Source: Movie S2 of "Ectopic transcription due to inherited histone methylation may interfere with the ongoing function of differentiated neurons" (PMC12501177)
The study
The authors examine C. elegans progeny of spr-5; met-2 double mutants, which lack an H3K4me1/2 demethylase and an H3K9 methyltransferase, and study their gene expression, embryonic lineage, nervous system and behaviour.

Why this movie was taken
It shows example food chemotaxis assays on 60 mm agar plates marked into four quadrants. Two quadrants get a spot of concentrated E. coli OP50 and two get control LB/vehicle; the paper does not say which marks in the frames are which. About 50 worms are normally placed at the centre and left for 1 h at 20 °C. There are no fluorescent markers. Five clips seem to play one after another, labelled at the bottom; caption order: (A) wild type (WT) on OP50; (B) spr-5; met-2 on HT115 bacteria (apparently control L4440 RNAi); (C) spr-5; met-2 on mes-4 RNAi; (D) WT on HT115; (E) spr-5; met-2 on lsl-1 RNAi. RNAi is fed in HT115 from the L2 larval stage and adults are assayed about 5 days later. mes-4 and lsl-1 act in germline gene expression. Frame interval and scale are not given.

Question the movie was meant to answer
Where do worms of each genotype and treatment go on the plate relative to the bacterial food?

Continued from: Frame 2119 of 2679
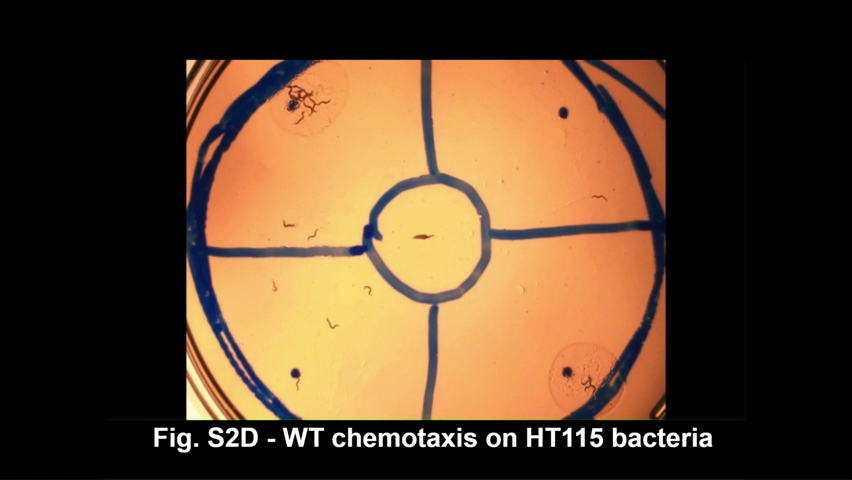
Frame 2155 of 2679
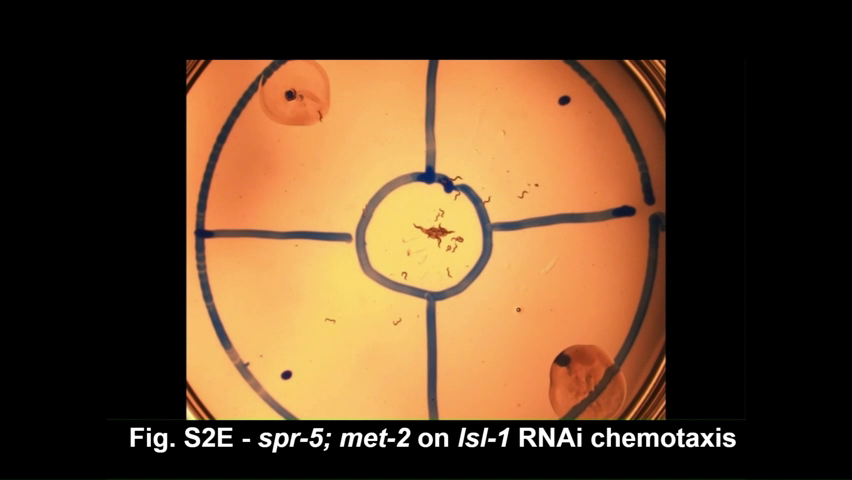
The HT115-reared wild-type clip closes with worms still held on both probable OP50 spots and a few roaming, one crossing an unspotted mark.

A new population is now searching: spr-5; met-2 adults with LSL-1 knocked down. In other work, LSL-1 is a zinc-finger transcription factor that promotes germline gene expression, so its loss probably removes an activator of the ectopic program, whereas MES-4 loss targets the chromatin memory beneath it.

These worms are already dispersing. Much of the clump remains, but individuals with S-shaped bodies cross the ring into both unspotted quadrants. One worm outside a spot moves onto its edge, an earlier arrival than in the uncorrected mutants, so its crawling is effective. A single early arrival cannot establish food guidance, and this clip may simply begin later after release.

The opposite spot's uneven texture precedes any visible worm there, so it is not evidence of feeding.

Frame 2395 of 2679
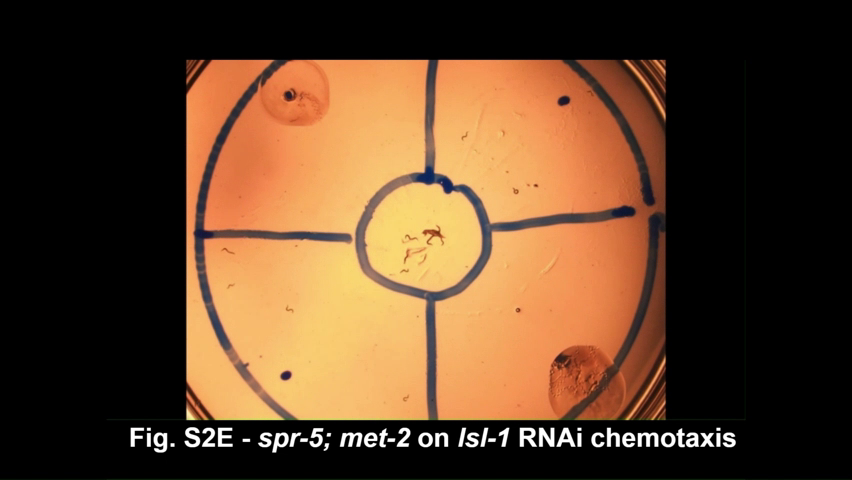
The lsl-1 RNAi spr-5; met-2 worms now disperse quickly and some find food, mainly at one probable OP50 spot. The clump falls to a small knot early, and the first animals reach that spot's edge while others are still leaving the ring. Ruts then spread from one margin across most of the surface, showing continued crawling on food, and about five or six bodies can be made out there by the end.

Many worms first fan out through an unspotted quadrant, but their number falls there without gathering at its mark; some probably leave the view. The opposite spot takes at least two visitors: the early arrival crawls in to the mark, and a second worm approaches and enters by about frame 2206. Tracks there stay modest, but one faint body remains on its lower margin, so retention by bacteria seems at least partly intact.

These animals look about a quarter shorter than those in the other clips, so they may be younger or slower-growing. In other work, spr-5; met-2 progeny are developmentally delayed and LSL-1 depletion only partly corrects this [PMC13684460]. The better arrival still fits LSL-1-dependent germline transcription impairing otherwise usable neurons, although better motility, age or health could contribute. Rescue is probably incomplete: several worms still wander, and a few remain in the ring, where some persistent outlines are probably agar scars.

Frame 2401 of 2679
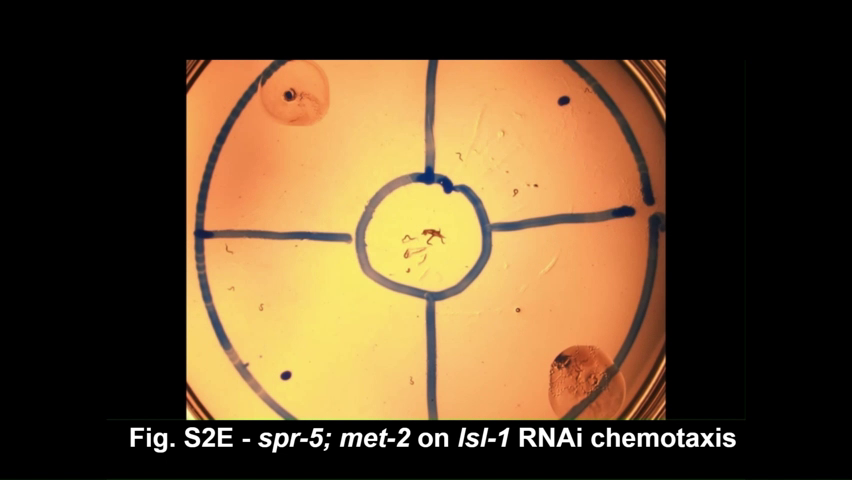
The lsl-1 RNAi spr-5; met-2 worms hardly redistribute in this very short interval. On the busier probable OP50 spot a few bodies shift among the existing ruts and no animal appears outside, which fits retention. The opposite spot shows no clear change. The lighting brightens abruptly here, so small differences in how ruts show are not evidence of new crawling.

The animals still searching are mobile. In one unspotted quadrant, a worm heads back toward the ring; in the other, one drifts outward toward the plate edge while another moves inward. None gains ground on a spot, but so short a step cannot tell faulty orientation from the brief reorientations that any searching worm makes. Others, including small worms in the ring and two near the plate margin, mainly change posture in place, so motor or health differences may persist in some.

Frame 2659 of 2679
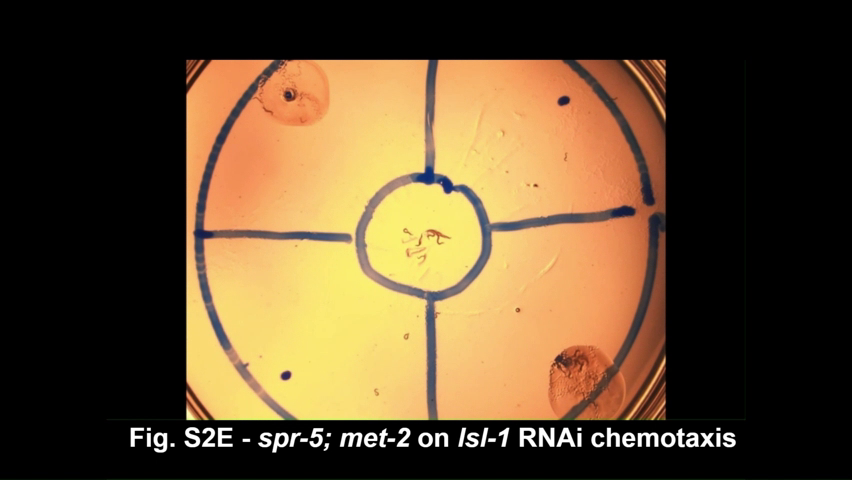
The lsl-1 RNAi spr-5; met-2 worms are still recruiting to food, and some do it directly. Around frame 2500 one worm leaves the ring and crawls almost straight to the busier probable OP50 spot, entering within about 30 frames. Three more cross into this quadrant from the neighbouring unspotted one: one enters at about frame 2555, another reaches the edge and works its way in by about 2600, and the third drifts past. Food guidance and crawling are therefore both usable in at least some of these animals, although wandering alone could bring an occasional worm to a spot. The opposite spot also gains ruts along its outer margin as worms enter and crawl on it. Several worms pass near the mark in one unspotted quadrant but do not settle.

Rescue remains incomplete: a dark knot in the ring keeps changing shape, so it contains live animals that go nowhere, and a few others still roam. Like mes-4 knockdown, lsl-1 knockdown therefore fits ongoing germline misexpression impairing otherwise usable circuits, with uneven RNAi or health probably explaining the stragglers. In other work, most LSL-1-dependent misexpressed genes also require MES-4 [PMC13684460], so similar effects on behaviour would be expected. Single plates cannot rank the two.

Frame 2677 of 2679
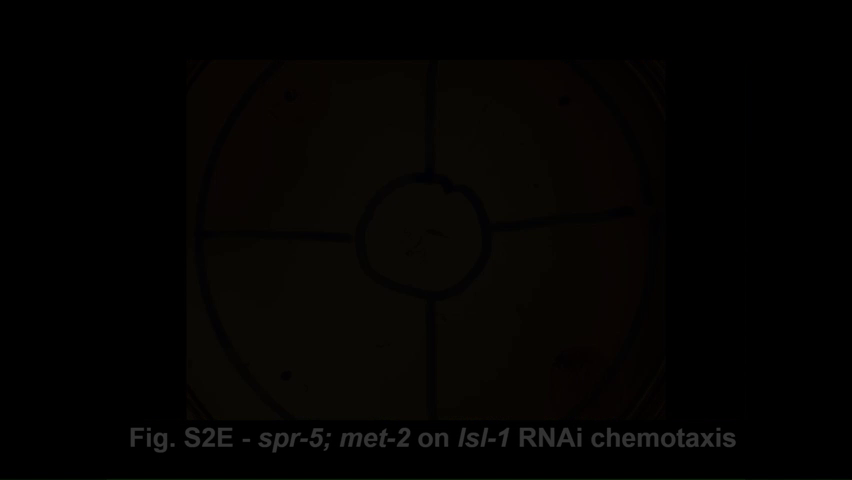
The lsl-1 RNAi spr-5; met-2 population ends divided between animals held on food and a few still searching; the darkening is a fade-out. In the last readable views, bodies and ruts remain on the busier probable OP50 spot and no worm visibly leaves it. On the opposite spot one worm follows the outer margin, a second joins it from the plate side and the faint third stays put, so that spot is also in use and retention persists.

In one unspotted quadrant, a curled worm straightens and creeps outward, while another crawls steadily toward the control mark. That second animal can plainly move, so it is probably misdirected or simply exploring. Worms in the ring bend and uncurl without leaving, which fits a residual motor or health defect.

Across the clips, both wild-type groups gathered on food, the uncorrected mutants largely stayed near release, and either knockdown improved arrival without making it complete. That supports ongoing germline gene misexpression, rather than only fixed developmental wiring errors, disturbing food search. Neither neuronal activity nor gene expression is visible here, so improved motility or health could contribute.

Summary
*C. elegans* finds food when head sensory neurons detect bacterial cues, interneurons bias turning and body-wall muscle drives crawling; food contact then slows and holds the worm. This sequence is known from other work; the movie shows only its behavioural output. Times are frame numbers, as real time is not given; the five clips have nearly equal lengths of about 500-540 frames.

OP50-fed wild-type worms had broken out of the release clump by frame 13, were mostly on one probable OP50 spot by about frame 70 and stayed to frame 529. Uncorrected spr-5; met-2 mutants (541–1069) dispersed slowly; about half remained in or near the ring and only a few reached each spot. With mes-4 RNAi (1087–1608), mutants built up to nine or ten on one spot with fewer on the other, though many kept wandering. Wild-type worms on HT115 (about 1612–2136) were held in transfer liquid for the first 40-odd frames, then reached both spots but left more roamers than OP50-fed worms. With lsl-1 RNAi (about 2141–2679), mutants gathered mainly on one spot and were still arriving late. This fits ongoing germline misexpression disturbing usable circuits, but neither expression nor neuronal activity is visible.

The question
Wild-type worms go to the round spots and stay: most of them on OP50 (frames 70–529), and many, with about ten still roaming, on HT115 (1963–2119). Uncorrected spr-5; met-2 worms mostly stay in or near the release ring, with about three on one spot and one or two on or at the edge of the other (889–1069). Mutants on mes-4 RNAi (1423–1601) or lsl-1 RNAi (2395–2671) reach food more often, but some stay central or wander. Control marks attract passers-by without holding them.

The movie answers this partly. The destinations are clear, but spot identity is inferred, each condition has one plate, the clips do not all begin at the same moment after release, real time-lapse rates are unknown, and overlapping worms prevent exact counts. It cannot separate poor sensing from poor crawling. The lsl-1 RNAi worms also look about a quarter shorter than the others, so age or growth may differ.

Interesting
First, mutants that reach food seem to remain there, so search may fail while retention is largely spared. I am moderately confident, because few uncorrected mutants arrive. Placing mutants directly on OP50 and measuring leaving rate and slowing would test this.

Second, individuals fail differently. Some mutants crawl well yet miss food, others bend in place near the centre, and two uncorrected mutants stalled at the very edge of a spot (about 956–1066), where orientation should no longer be limiting. Variable germline misexpression or uneven RNAi could produce separate orientation and motor defects. I am confident of the variation but not its cause; a wild-type worm also lingered beside a spot, and a few wild-type worms never left the centre. Tracking single worms for speed and turning, then measuring a germline reporter in the same animals, would test the link; neuron- or muscle-specific rescue could locate it.

Third, HT115-reared wild-type worms gather later and less completely than OP50-reared ones, and both wild-type groups occupy the two spots unequally. The late start in liquid explains part of the lag, but the first food contact still took about 80 frames after escape against about 20. Past diet may weaken attraction, while retention locks in whichever spot is reached first. My confidence is low with one plate each. Replicate plates timed from the first free crawl, vitamin B12 supplementation and randomised release positions would test both ideas.

